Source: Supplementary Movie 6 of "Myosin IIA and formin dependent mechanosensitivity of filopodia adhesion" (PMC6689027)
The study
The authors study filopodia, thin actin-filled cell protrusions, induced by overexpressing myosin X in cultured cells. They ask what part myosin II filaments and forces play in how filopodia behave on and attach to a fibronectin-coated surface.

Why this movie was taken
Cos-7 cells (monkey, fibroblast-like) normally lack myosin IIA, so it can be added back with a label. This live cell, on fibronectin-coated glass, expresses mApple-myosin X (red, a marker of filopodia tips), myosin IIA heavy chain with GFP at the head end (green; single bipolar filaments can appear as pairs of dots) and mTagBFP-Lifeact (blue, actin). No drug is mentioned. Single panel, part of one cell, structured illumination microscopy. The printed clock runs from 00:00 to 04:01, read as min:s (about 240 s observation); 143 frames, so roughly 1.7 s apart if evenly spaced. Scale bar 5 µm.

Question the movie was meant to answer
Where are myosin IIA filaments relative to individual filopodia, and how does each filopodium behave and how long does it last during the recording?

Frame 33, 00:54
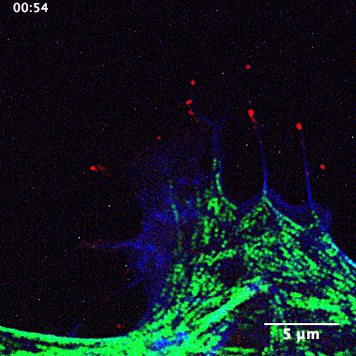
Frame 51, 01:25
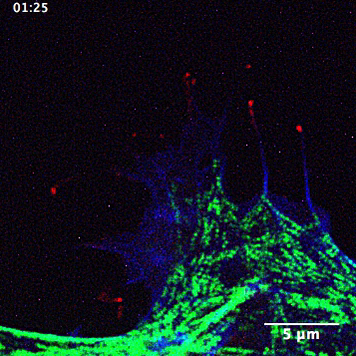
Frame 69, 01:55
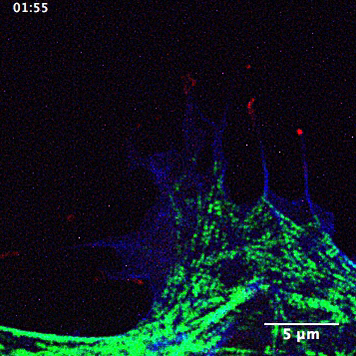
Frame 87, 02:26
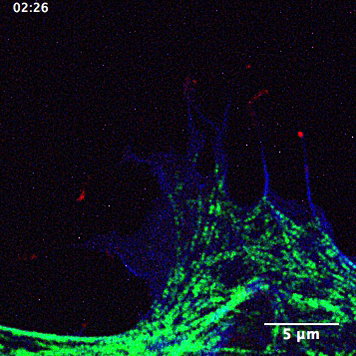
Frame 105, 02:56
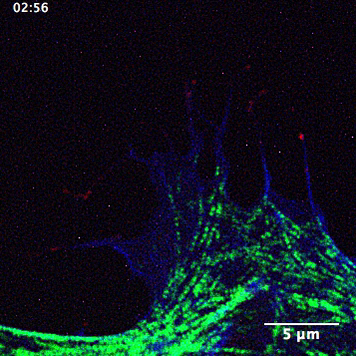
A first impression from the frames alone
A new filopodium appears to join an existing prong, turning the prong base into an actin bridge. Seen: myosin X runs out from the sheet and parks within about half a micron of the prong's long-lived tip spot (01:01-01:08). A straight Lifeact shaft then appears beneath it. By about 02:10 the original prong no longer stands out as a separate curved finger. Its proximal part forms an oblique actin link between the IIA-containing stalk and the new shaft. Inference: the new bundle may have zippered onto the prong or taken over its tip contact. The IIA-loaded stalk would then be linked sideways to a filopodium that began without IIA at its base. This could explain why the new filopodium was steady before IIA was evident at its own root, and would make it a poor counterexample. Overlap in projection is the main alternative.

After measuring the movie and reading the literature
Old prong persists beside new filopodium
In one cell, a new cell protrusion grew close beside an older forked one and seemed to take it over, but the older one's outer end and tip stayed put and only dimmed; whether the two touch lower down, where they come within about a quarter of a micron, cannot be settled.

Untested first: no image of height or membrane and no cut exist, so contact and force between the two filopodia cannot be decided. All of this is one event in one cell.

The question is whether a filopodium growing from the advancing sheet joins the left prong of a fork whose stalk carries myosin IIA, turning the prong into an actin link.

The first part of the sighting holds. Between frames 24 and 38 myosin X climbs left of the prong and stops 0.4-0.6 µm from its tip spot. Lifeact then fills in along that path. At ordinary contrast the result looks like a straight shaft with an oblique strut.

The second part fails at the prong's distal end. With its position left free, a second shaft remains at x about 192.5 in rows 84-91 in six of six windows after frame 60, where the prong was before; a true valley separates it from the newcomer in five of six. Its flank signal is one-sided and larger, relative to the peak, than in three isolated shafts. Injected pairs show the fit works from 3 px of separation. The old tip spot stays to the end. So the prong was not zippered up. It dims while its sister brightens, and the strut is its own lower part.

Lower down I cannot be so firm. In rows 92-107 the prong is only a shoulder after frame 72, shifts 1-2 px towards the newcomer and dims more than its ends. Side contact or a local merger over about 1 µm remains possible, at about 25%. My first fit had bounds that helped hold the prong in place; I replaced it.

Mechanical linkage has no support. The new shaft turns by only 1-3 degrees at the junction. The prong tip stopped retracting near the newcomer's arrival, but the right prong stopped too; a third tip did not, so the stop belongs to the fork. IIA appears in the newcomer's own root region from frames 61-66.

Movie 1, the only other opened movie where this is testable, shows a neighbour meeting a long filopodium in a Y that comes and goes. Figures 1 and 2 and the passages read do not discuss such junctions. Fusion of myosin X filopodia is published, with myosin X running to the longer partner's tip; here the tip spots stay apart.

Conclusion: distally separate neighbours and a fading prong; the takeover reading is not supported, and contact below the tips is open.

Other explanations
1. Local side contact or partial merger over about 1 µm, rows 92-107, with the tips separate (about 25%). For: gap 0.2-0.3 µm, shoulder only, 1-2 px shift, extra mid-prong dimming. Against: the shaft reappears at its old place beyond; the new shaft turns by only 1-3 degrees at row 100.
2. Full zippering of the prong onto the newcomer (about 3%). Against: distal shaft still at x about 192.5, valley in 5 of 6 windows.
3. Takeover of the tip contact (about 3%). For: the prong tip's retraction (7.4 nm/s) stops at about 49 s, near the newcomer's arrival. Against: the right prong, which the newcomer does not approach, slows at 43 s too (2.4 to 0.1 nm/s). A third tip on another filopodium did not stop then (5.5 to 3.1 nm/s, break at 175 s), so the stop is shared by the fork, not the whole cell. The two tip spots never combine.
4. IIA of the stalk steadying the newcomer through the link: untested, since it needs a cut or force measurement. IIA spots appear in the newcomer's own root region from frames 61-66.
5. Imaging side lobe or compression as the second peak (about 4%). Against: one-sided, beyond what three isolated shafts show, and at the prong's earlier position.

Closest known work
PMC5651867 (opened) is nearest: in myosin X-expressing cells a short filopodium met and fused with a longer neighbour, and its myosin X then ran to the longer one's tip (47 intrafilopodial movements after merger). Same: the kind of event proposed. Differs: here two tip spots stay apart. Left as new: nothing shown; only the untested idea that a IIA-bearing fork could steady a neighbour sideways.
PMC7296148 (opened): drifting actin bundles fuse tip-first, zipper-like, within seconds.
PMC2910478 (opened): lateral filopodia, some with myosin II, merge into arcs.
PMC4167701 (opened): introduction says poorly anchored filopodia fuse with neighbours.
PMC5478281 (abstract only): tension-controlled axon zippering.

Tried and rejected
A check failed on an import. Single-row fits swapped components at rows 91-94. The a check fit used narrow position bounds and is superseded by a check. The fork-vertex finder was unstable, so I make no unzipping claim. The new-shaft area above and below the junction was too affected by the sheet to test addition of bundles. Tip arrest as a sign of contact was rejected because the right prong also stopped, although a third tip did not.

